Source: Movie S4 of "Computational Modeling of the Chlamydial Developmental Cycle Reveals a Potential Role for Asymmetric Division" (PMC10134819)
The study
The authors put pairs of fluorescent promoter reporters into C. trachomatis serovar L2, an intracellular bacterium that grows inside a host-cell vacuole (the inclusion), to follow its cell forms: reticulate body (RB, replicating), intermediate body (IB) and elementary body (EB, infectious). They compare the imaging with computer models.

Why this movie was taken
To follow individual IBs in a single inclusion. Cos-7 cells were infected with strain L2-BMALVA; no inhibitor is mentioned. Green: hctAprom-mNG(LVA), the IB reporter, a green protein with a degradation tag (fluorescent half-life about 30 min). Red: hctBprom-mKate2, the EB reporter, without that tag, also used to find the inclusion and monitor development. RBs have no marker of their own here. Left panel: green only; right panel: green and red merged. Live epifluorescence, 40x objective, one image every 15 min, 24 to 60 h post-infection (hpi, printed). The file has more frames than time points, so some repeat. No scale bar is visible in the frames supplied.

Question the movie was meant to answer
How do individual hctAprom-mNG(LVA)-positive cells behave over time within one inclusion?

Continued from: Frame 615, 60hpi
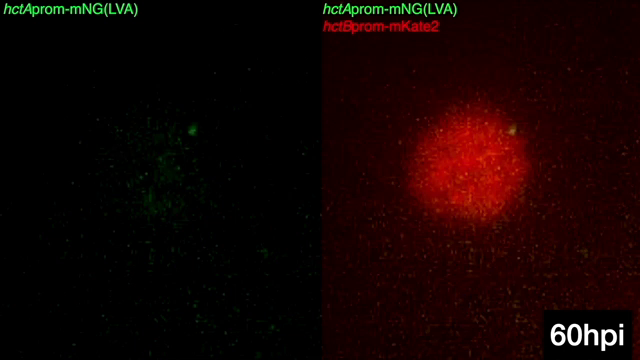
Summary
*Chlamydia* RBs replicate inside the host-cell inclusion. Some progeny become IBs, which switch on *hctA* and mature into infectious EBs, which express *hctB*. Unstable mNG(LVA) reports recent *hctA* expression, while stable mKate2 accumulates as cells mature.

At 24 hpi the inclusion shows only a faint, diffuse *hctA* signal. The first probable IBs appear at 25–26 hpi, the clearest at the inclusion's edge, and three are briefly lit at 26–27 hpi. *hctB* reporter is already rising faintly by 25 hpi, dominates by 31 hpi and keeps building to about 45 hpi, then changes little per cell area while the inclusion finishes enlarging, as expected of a growing EB store. This agrees with earlier live imaging, in which *hctB* expression began at about 22 hpi and rose linearly (PMC7567582).

The diffuse *hctA* glow holds until about 38 hpi, then falls to less than half. Meanwhile single IBs light up asynchronously: one from late 35 hpi to 37 hpi; a group growing from one to three between about 46 and 50 hpi, mostly faded by 55 hpi; and a focus still present at 60 hpi. The inclusion remains intact, so the EBs stay stored inside it. RB growth is never seen directly, because RBs are unmarked.

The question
The movie answers this partly. Individual *hctA*-positive cells appear at different times, brighten and then lose signal; they do not stay on through the movie. The 36 hpi focus shows this best: it appears within one image, peaks, falls to a third over 75 min while shifting along the edge, and is gone by 38 hpi. The 46–55 hpi group shows a longer episode, of several hours. Both fade somewhat more slowly than mNG(LVA) decay alone, so *hctA* expression probably tapers. No focus visibly splits, and their number does not rise as they fade, which supports IBs that mature without dividing. In the companion movie with an RB reporter, by contrast, bright foci are present from start to end and some grow into a large cluster.

Images 15 min apart, epifluorescence blur, and foci that vanish or jump between images at 27 and 60 hpi mean that cells could have left focus or divided unresolved. No focus can be traced into an mKate2-rich cell, so its maturation is inferred.

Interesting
1. The bright IBs mostly sit at the inclusion's edge (26, 36, 50 and 60 hpi). Conversion may begin among RBs near the inclusion membrane, or crowded EBs may hide interior IBs or push them outward. Many foci in the companion RB-reporter movie also lie near the edge, which fits either. Confidence is moderate for the position, low for the cause. Confocal imaging with inclusion-membrane and RB markers across many inclusions would test this.

2. Up to three IBs lie close together at about 50 hpi and fade within a similar period, moving round the edge one way and then back together. They may be sister progeny of one RB lineage converting nearly in step, or neighbours sharing a local cue or focal plane. Confidence is low. Faster 3D lineage tracking, compared with randomly placed onsets, would distinguish these.

3. The inclusion still contains an *hctA*-positive focus at 60 hpi, when *hctB* reporter dominates and inclusion size has nearly plateaued. A small RB pool may keep supplying IBs, or an IB may be stalled. Confidence is moderate for late expression, low for the source. An RB reporter, or blocking RB division late and checking for new IBs, would test it.

